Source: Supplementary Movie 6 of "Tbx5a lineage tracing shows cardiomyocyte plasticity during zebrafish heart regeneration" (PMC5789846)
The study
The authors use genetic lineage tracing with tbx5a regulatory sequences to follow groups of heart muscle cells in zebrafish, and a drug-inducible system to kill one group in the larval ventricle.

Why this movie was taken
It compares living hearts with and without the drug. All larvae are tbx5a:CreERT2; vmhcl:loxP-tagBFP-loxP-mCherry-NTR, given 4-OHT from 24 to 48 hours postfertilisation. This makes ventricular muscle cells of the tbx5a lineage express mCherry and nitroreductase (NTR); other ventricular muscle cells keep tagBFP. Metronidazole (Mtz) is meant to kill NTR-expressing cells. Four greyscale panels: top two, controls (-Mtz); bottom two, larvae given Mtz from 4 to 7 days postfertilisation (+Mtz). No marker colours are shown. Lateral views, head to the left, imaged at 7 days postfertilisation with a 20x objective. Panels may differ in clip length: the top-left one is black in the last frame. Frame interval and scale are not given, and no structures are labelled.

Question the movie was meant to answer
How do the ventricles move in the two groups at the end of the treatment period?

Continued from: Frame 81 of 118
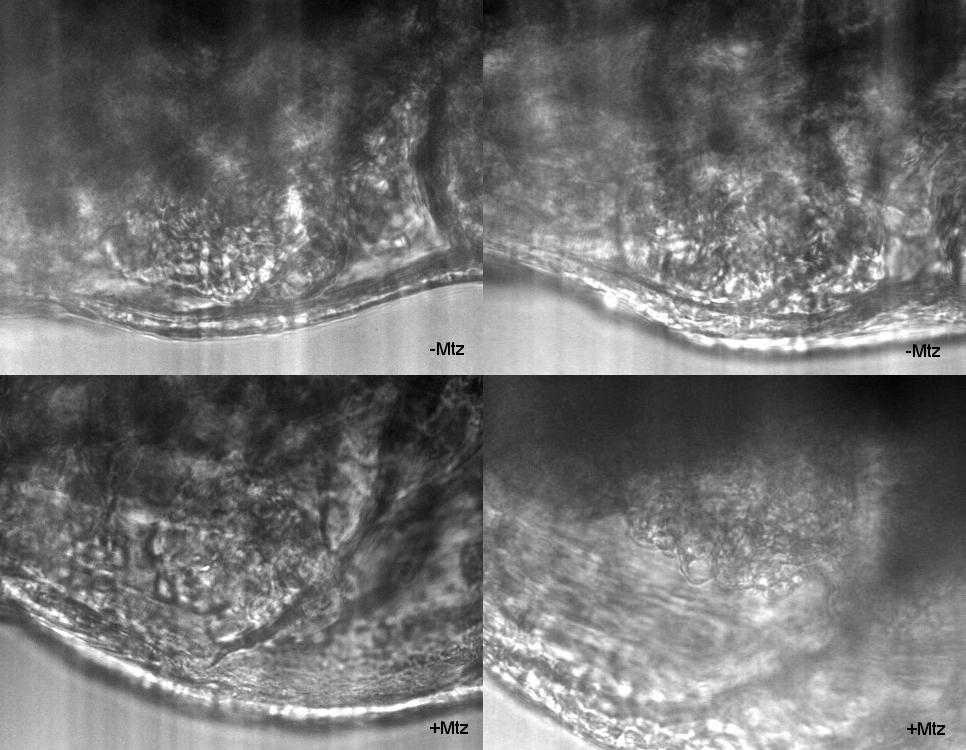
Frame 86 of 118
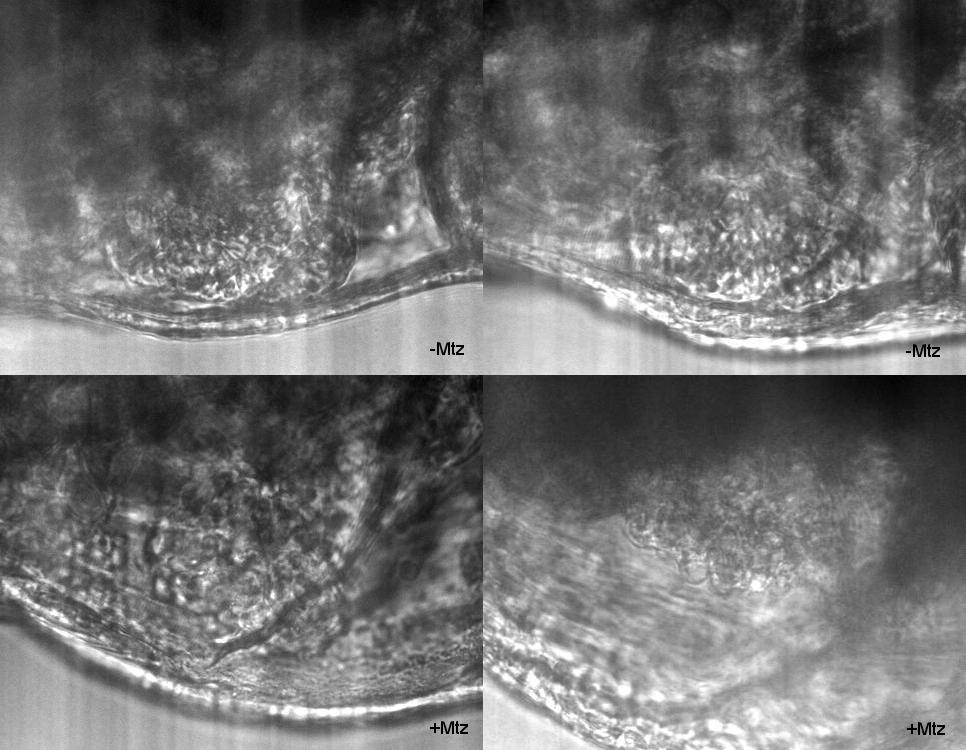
The first control's ventricle completes filling. The thin-walled bulge reaches nearly full size by about frame 82 while the trabeculae are still fairly compact. They then loosen into streaks over frames 83 and 84, and the head-side border spreads outward. The darker chamber behind is drawn furthest dorsally over these frames, leaving a wedge of clear pericardial fluid, so the atrium has probably just emptied. The short lag fits blood stretching the ventricular wall nearest the inflow before it opens the spaces between trabeculae. The bulge stays swollen afterwards because the ventricle is full. The second control moves the opposite way: from about frame 82 its muscle shortens, and by frame 86 its dark cleft is reopening.

In the first treated heart, the tailward fold is pushed against the outer wall by frame 83 and the notch stays closed, the same filled phase as in earlier cycles.

The second treated heart contracts: over frames 83 to 86 its mass and protrusions are drawn quickly toward the head, while the hazy tailward tissue spreads. The onset is as brisk as in the controls, but the mass is displaced more than it is compressed, so little blood may be ejected.

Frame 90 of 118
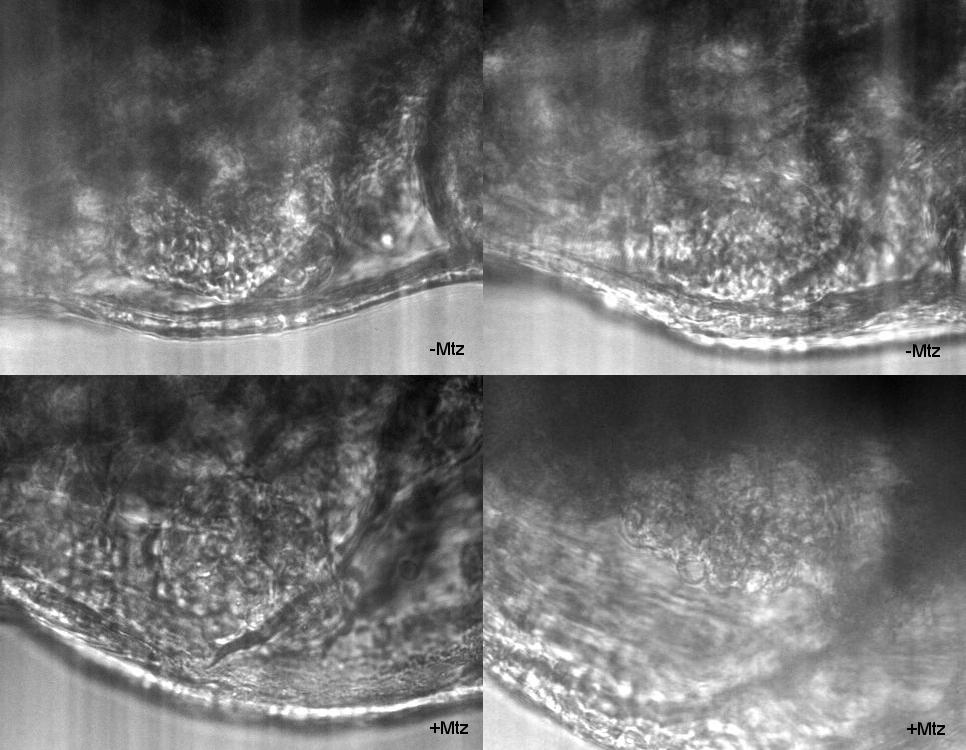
The first control's fifth contraction becomes strong, again 19 frames after the last. The thin-walled tailward bulge starts shrinking by frames 87 to 88, then the trabeculae pack into beads, and by frame 90 the head-side border has drawn in and a dark boundary separates the mass from the small, crumpled bulge. The bulge withdraws together with the ventricle to within a frame or two, while the darker chamber behind spreads ventrally. This opposition makes the chamber behind, not the bulge, the probable atrium, refilling as the ventricle ejects. The second control's ventricle continues into systole, with denser beads and a clear cleft beside its ventral lobe.

In the first treated heart, the tailward border draws in and the dark notch reopens by frames 89 and 90, again on its 19-frame cycle. The rhythm persists, but ejection remains unmeasured.

The second treated heart is in late contraction: its mass and protrusions creep further headward at a falling speed. The remaining movement is small, and the texture is compressed far less than in either control.

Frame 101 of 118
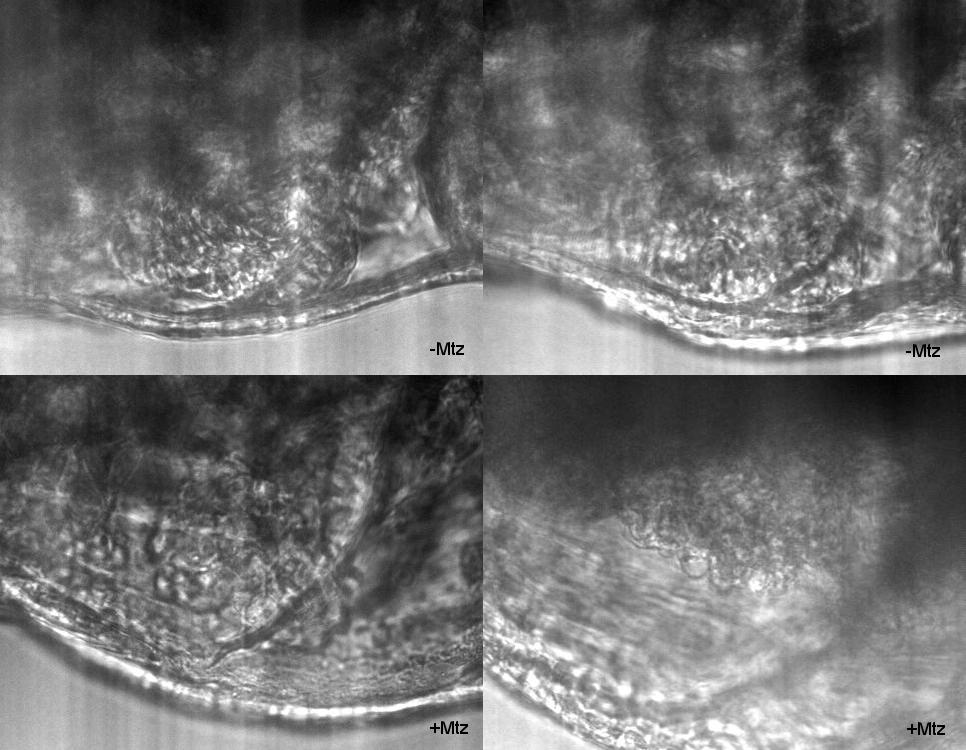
The first control's heart completes systole and refills for another beat. Its ventricle keeps shortening until about frame 95 and stays beaded to about frame 97, while the probable atrium behind it spreads ventrally. By frame 99 the thin-walled tailward bulge is expanding, and by frame 101 it is nearly full and the trabeculae have loosened into streaks, as the atrium draws dorsally. This is 18 to 19 frames after the same phase last cycle.

The second control reaches its smallest size near frame 93, then recoils partly and pauses with its cleft still open. The ventral lobe enlarges slightly with the rest of the ventricle. Early recoil alone therefore fills this ventricle only partly, and it awaits the faster step that ended the pause in earlier beats.

The first treated heart draws in until about frame 97. Its tailward border then swings out, displacing the fold and narrowing the notch by frame 101, on schedule. The second treated heart stops moving headward near frame 91 and drifts slowly back. Its pattern of slow recoil and pause is like the second control's, so its near-stillness here is the relaxed part of a regular beat.

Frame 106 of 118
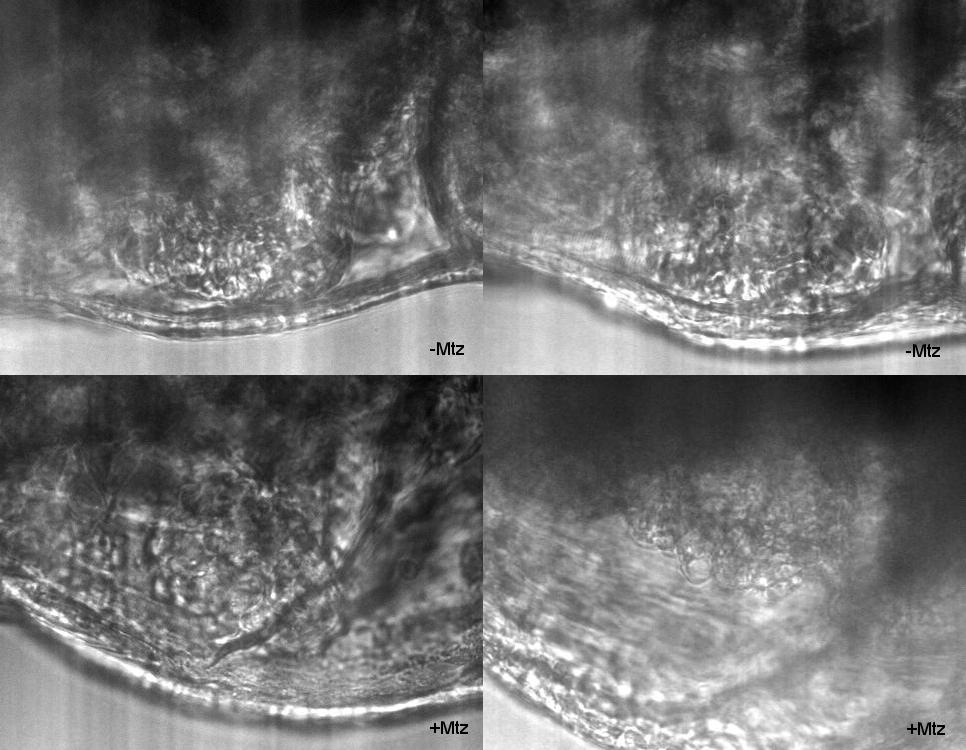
The first control's ventricle is full and about to contract. Its trabeculae remain loosely packed and its head-side border stays near its filled position. The thin-walled bulge is swollen until about frame 105 and starts to withdraw by frame 106, as the darker chamber behind it begins to spread ventrally. The bulge therefore marks the first movement of the ventricle's tailward wall, while the probable atrium has already emptied and is refilling.

The second control's ventricle takes its fast filling step over frames 102 to 104. The dark cleft fills with texture, leaving one broad mass with a rounded tailward border, and the ventricle is full at frame 106.

In the first treated heart, the tailward border is furthest out near frame 103 and the notch stays nearly closed, beginning to reopen by frame 106 as the next inward movement starts. The second treated heart steps outward over frames 102 to 104 and stays there: its head-side edge and ventral protrusions move out together. This filling step comes 26 frames after the last, nearly in time with the second control's, but the excursion is smaller.

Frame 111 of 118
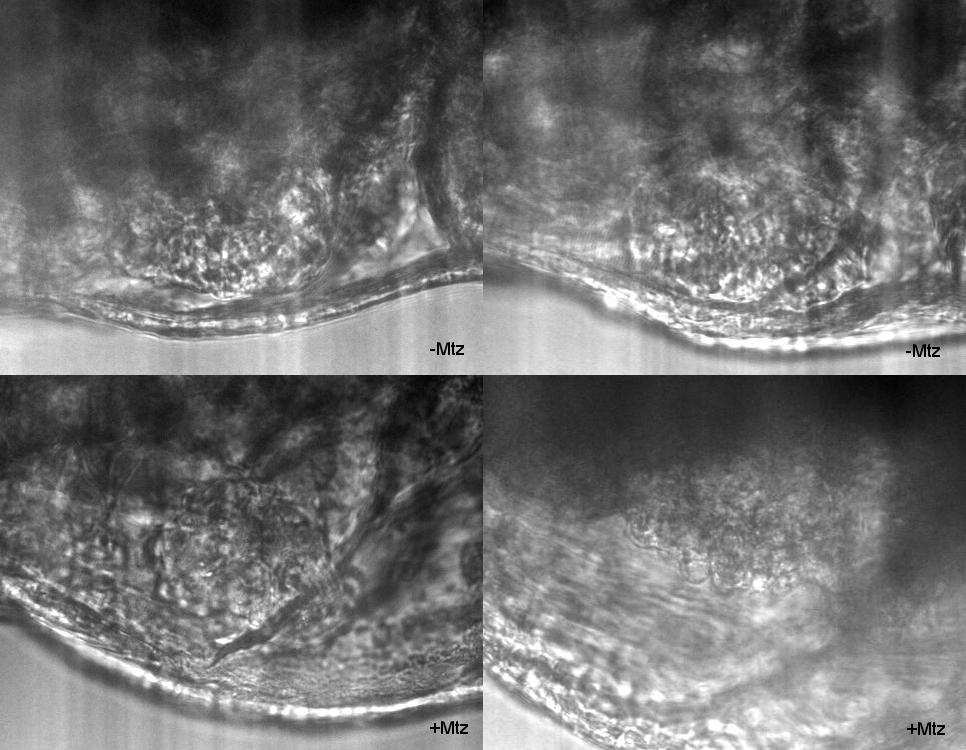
All four hearts are now contracting. In the first control, the tailward bulge withdraws and crumples against the trabecular mass by frame 108, the trabeculae tighten into beads by about frame 109, and pericardial space opens under its head-side border. The darker chamber behind spreads ventrally, so the probable atrium is refilling during this sixth ventricular contraction, again 19 frames after the last. The second control also enters systole, its texture condensing around frames 108 to 109 and its cleft reopening by frame 111.

In the first treated heart, the tailward border draws in on its usual cycle and the dark notch reopens. Most of the movement is on its dorsal and tailward side, while its ventral, head-side part stays almost fixed. The second treated heart joins them: from about frame 109 its mass is pulled quickly headward, its protrusions keeping their order as they travel with the surface. The difference between groups is therefore not beating against stillness. Treated hearts contract in rhythm, but their tissue is compressed much less.

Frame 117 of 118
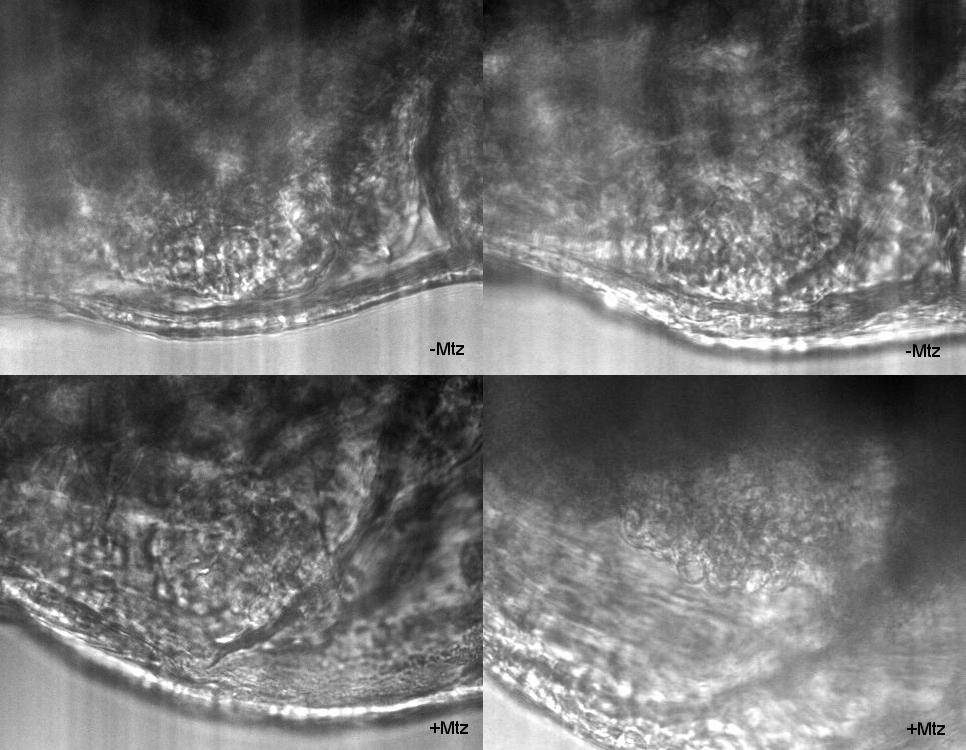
The two control ventricles finish shortening. In the first control, the trabeculae reach their tightest packing near frame 114. By frame 117 the thin tailward wall starts moving out again, roughly 18 frames after the same phase last beat, as relaxing muscle begins to admit blood. The second control shortens until the end of the interval, its mass compact and its cleft open.

The first treated heart draws in until about frame 116, then tissue begins to spread toward its tailward side, on schedule for another filling phase. The second treated heart creeps headward at a falling speed until about frame 117, completing its fifth observed contraction, with its protrusions in the same order.

Overall, both Mtz-treated hearts beat regularly, one at nearly the first control's period and the other at nearly the second control's. The treated hearts differ from the controls mainly in strength: their tissue moves less and is compressed much less. That suggests weakened ventricular pumping, perhaps from muscle loss, but the single focal plane, uncertain chambers and only two larvae per group leave cell death and output unproven.

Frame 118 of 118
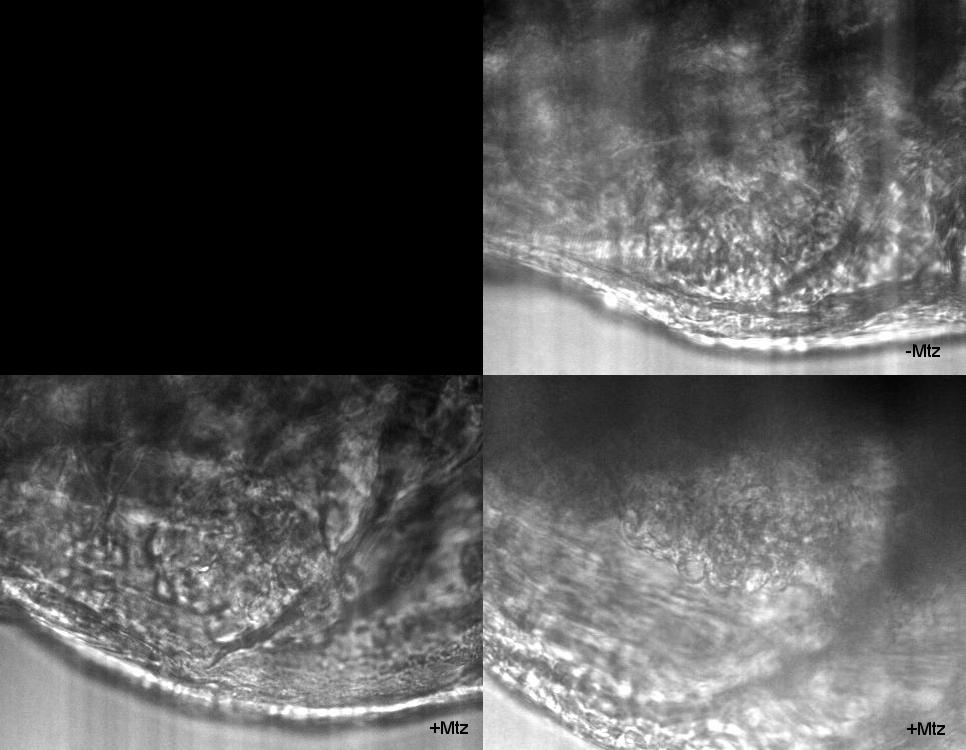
The first treated heart starts another cycle on time. The rounded fold at its tailward border stands out beside the still-open dark notch, the phase seen near frames 63 and 81. A pacemaker therefore still drives this heart after three days of Mtz, and some muscle still responds. The fold is probably atrial tissue near its fullest, just before the ventricle fills, so it says little about how strongly the ventricle ejects.

The second control's ventricle is near the end of systole, its trabecular texture compact and the cleft open. The second treated heart's mass and protrusions do not visibly change, because it has just reached the turning point of its beat. The first control's clip has simply ended; its heart has not stopped. The comparison supports regular beating in all four hearts, with much less compression of the tissue in the two treated with Mtz.

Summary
The larval heart pumps by alternation: the atrium fills the ventricle, whose wall and trabeculae then shorten to eject blood. All four hearts beat regularly. The first control repeats every 18 to 19 frames: its ventricle is fullest near frames 9, 28, 47, 65, 84 and 103, then shortens for about 12 frames while its trabecular texture packs into beads. The thin-walled tailward bulge swells and shrinks with the trabeculae, so it is ventricular wall. The darker chamber behind it does the reverse and is probably the atrium. The second control repeats every 25 to 26 frames (fullest near 4, 30, 55, 80 and 106), and its filling comes in two steps, a partial recoil and then a fast expansion.

Mtz is expected to kill NTR-expressing ventricular muscle while sparing tagBFP cells. The first treated heart cycles every 19 frames, its tailward border swinging out (frames 26, 45, 64, 82 and 101) and then withdrawing. The second cycles every 26 frames, pulled quickly headward from about frames 5, 31, 57, 83 and 109 and stepping back outward near 25, 51, 77 and 103.

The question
The movie shows a difference in strength rather than in whether the hearts beat. In each cycle, the trabecular texture of the control ventricles is compressed by about 16 to 24% of its area. The corresponding tissue of both treated hearts is compressed by only about 2 to 8%. The first treated heart moves mostly at its dorsal tailward side, with its ventral part almost fixed. The second is mainly displaced toward the head, with little narrowing (compare frames 56 and 65). This supports weaker ventricular contraction after Mtz. The limits are one focal plane per heart, different tilts, uncertain chamber borders in the treated hearts, two larvae per group, and no measured output, lineage signal or cell-death marker.

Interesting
First, each group has one heart with a period near 19 frames and one near 26. If the clips share a frame rate, which is not stated, rate does not separate the groups, while compression does. Pacemaking could survive because pacemaker cells lie at the junction of sinus venosus and atrium (PMC3473062), upstream of the targeted ventricle. I am sure of the rhythms. Timed calcium imaging of both chambers would test conduction.

Second, the second treated heart carries rounded protrusions that keep their order because they ride on the moving surface, beside a wide gap to the ventral wall. These could be ventricular muscle cells being extruded, as reported in llgl1 mutants (PMC11234374), or epicardial cells bordering a swollen pericardium. I am sure they persist, but not of their identity. mCherry, tagBFP, an epicardial reporter and a death marker would distinguish them, with Mtz-treated NTR-negative siblings as drug controls.

Third, the fastest ventricular filling in the first control coincides with the probable atrium drawing dorsally (frames 24 to 26, 43 to 45 and 81 to 83). This agrees with other work in which zebrafish ventricular filling depends mainly on atrial contraction (PMC8771564). The slow recoil before the fast step in the second control and second treated heart may be elastic, which is a guess. Chamber-specific reporters with blood-cell tracking could test it.

